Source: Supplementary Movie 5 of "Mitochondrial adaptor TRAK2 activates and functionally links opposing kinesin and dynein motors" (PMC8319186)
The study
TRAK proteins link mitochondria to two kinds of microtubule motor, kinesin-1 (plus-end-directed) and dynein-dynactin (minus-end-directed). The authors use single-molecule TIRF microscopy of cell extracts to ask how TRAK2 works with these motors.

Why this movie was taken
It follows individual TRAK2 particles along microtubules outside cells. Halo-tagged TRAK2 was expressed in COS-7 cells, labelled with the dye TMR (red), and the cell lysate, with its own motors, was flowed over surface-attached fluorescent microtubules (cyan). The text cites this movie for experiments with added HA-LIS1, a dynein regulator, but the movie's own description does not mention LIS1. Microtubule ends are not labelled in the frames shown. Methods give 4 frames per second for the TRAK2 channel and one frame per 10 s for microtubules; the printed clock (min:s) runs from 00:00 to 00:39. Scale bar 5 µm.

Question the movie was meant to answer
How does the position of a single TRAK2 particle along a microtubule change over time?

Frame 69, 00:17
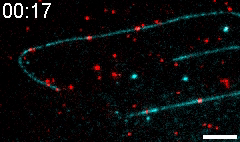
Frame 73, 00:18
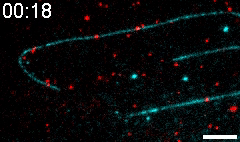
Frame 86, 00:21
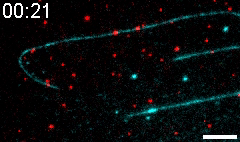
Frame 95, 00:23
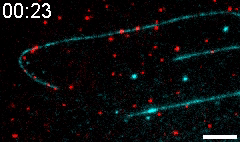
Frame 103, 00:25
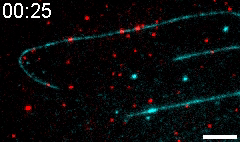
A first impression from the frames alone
Two independent TRAK2 runners pause at nearly the same lattice position about 17 s apart. Seen: the first cluster barely moves around frame 69. The second straight-filament runner almost stops around frame 137, at a position within a few tenths of a micrometre of the first pause, and is then lost. The first resumed and the second did not. Inference: a fixed feature such as a lattice defect, protofilament-number change, bound protein or surface linker could slow motors there, so pauses may be partly coded in the track rather than in the adaptor-motor complex. With two events, coincidence is quite possible because both runs contain several slow phases.

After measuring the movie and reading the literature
Two TRAK2 particles halt near one microtubule spot
Two TRAK2 particles travelling about 17 seconds apart along one microtubule slowed or stopped within about 0.1 micrometre of each other, but only 1 of 6 slow spots was shared between successive particles in this movie, so chance cannot be told apart from a fixed obstacle.

First, the limit: whether a microtubule codes pause sites needs many runs on one filament, and here there are two. That test cannot be run, so the cause stays open.

The first reader's observation is correct. A kymograph shows two bright TRAK2 particles running the same way along the straight microtubule. Runner 1 slows at 12.25 µm in frames 67-69; runner 2 halts at 12.14 µm in frames 135-140. After drift the gap is about 0.09 µm, inside one spot width. The events differ: runner 1 drops to about half speed and goes on, runner 2 stops for about 1.5 s and is lost. Drift is small and a runner on the neighbouring filament keeps moving in those frames, so it is not an artefact.

Is the match more than chance? In 7 of 9 pause definitions it has p = 0.06-0.13 for runner 2's stop and 0.11-0.27 for any pair; in 2 of 9 it disappears. The pair was chosen after the fact. Of six slow sites that could be compared, successive runners shared one: 1 of 4 on the straight filament and 0 of 2 on the curved one, where a runner also crossed at full speed a site where an earlier one was still parked.

Some measurements point the other way. The two runners' speed profiles correlate along the filament (r = 0.20-0.38); circular shifts make that significant with the stop included (p = 0.00-0.03), block shuffles do not (p = 0.05-0.17; 0.09-0.33 without it). On the curved filament two runners were both slower over partly overlapping stretches. Movie 3 shows several kinesin tracks ending near one place, though another passes it.

I put coincidence at 55% and a bound obstacle at 37%. Obstacles exist by design: microtubules are held by rigor kinesin-1, and lysate proteins sit still on filaments. Neither is labelled at this site. A lattice change is weaker: tubulin brightness falls 0.3-0.9 µm further on, and single kinesins did not pause preferentially at engineered junctions.

The paper shows halts without analysing their position. Supplementary Fig. 8 shows a kinesin halting and a second arriving at about the same place, unremarked; Methods use pauses only to split runs. Pausing and rigor roadblocks are known for TRAK1-kinesin and kinesin. What is left as new is one pair of TRAK2 events. Low interest.

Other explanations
1. A fixed obstacle at about 12.2 µm (rigor-kinesin tether or unlabelled lysate protein): about 37%. For: the glass carries 0.5 µM rigor kinesin-1 E236A, drawn beneath the filament in Fig. 1b; stationary DHC and TRAK2 sit on tracks in Fig. 5g; Supplementary Fig. 8 shows a KIF5C run halting while a second run arrives at about the same place; the positive speed correlation. Against: 5 of 6 slow sites were crossed freely, though an obstacle blocking only some protofilaments would allow that. The blocker is not labelled, so untested.

2. Lattice defect, seed boundary or protofilament change: about 7%. For: tubulin signal falls from roughly 90 to 57 between 12.5 and 13.0 µm in all six exposures. Against: the halts lie 0.3-0.9 µm before it; seed and free tubulin share one label, so a boundary cannot be seen; single kinesins did not pause preferentially at annealed sites.

3. Imaging or tracking artefact: about 1%. Drift is small and other runners keep moving.

Bleaching and detachment cannot be separated for runner 2's loss.

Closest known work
Nearest: PMC7305210 (opened, passages). TRAK1 with KIF5B: transient pauses increase with TRAK1; rigor kinesin-1 obstacles shorten kinesin runs; anchoring is proposed to lengthen waiting at obstacles. Same: TRAK-kinesin pausing and rigor blockers. Differs: TRAK1, purified, no repeat-site test found. Left as new: at most one pair of TRAK2 events in lysate at one site.

PMC6783262 (opened, passages): kinesin on quantum-dot cargo pauses transiently and then permanently at quantum-dot obstacles; small obstacles mainly cause detachment, with no extended pauses at rigor kinesin. Differs: engineered obstacles, no TRAK; the last point counts against a rigor tether causing a long stop of a single kinesin.

PMC5347089 (opened, passages): single kinesins detach more at mismatched annealed sites but do not pause preferentially there; multi-motor cargo pauses at defects.

PMC6139881 (opened, passages): model with spontaneous kinesin-1 pausing of mean 0.12 s, shorter than the halts here.

PMC10011603 (opened, passages): TRAK with both motors; matched passages show syntaphilin stalling and exclusion of pauses, no shared site.

Schneider 2015 and Liang 2016 were seen only as citations, not opened.

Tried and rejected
- Global frame stall, repeated frames, drift: rejected.
- The bright tubulin mark: it is at about 5 µm (frames 54-117), not 12.2.
- The tubulin drop as the cause: 0.3-0.9 µm further on, not convincing.
- Speed set everywhere by position: circular shift suggests it (p = 0.00-0.03 with the stop), block shuffle does not establish it (p = 0.05-0.33 across ranges and windows). Unresolved, not rejected.
- A visible stationary red particle at 12.2 µm: none persistent.
- TRAK2 repeat sites in other movies: not testable.

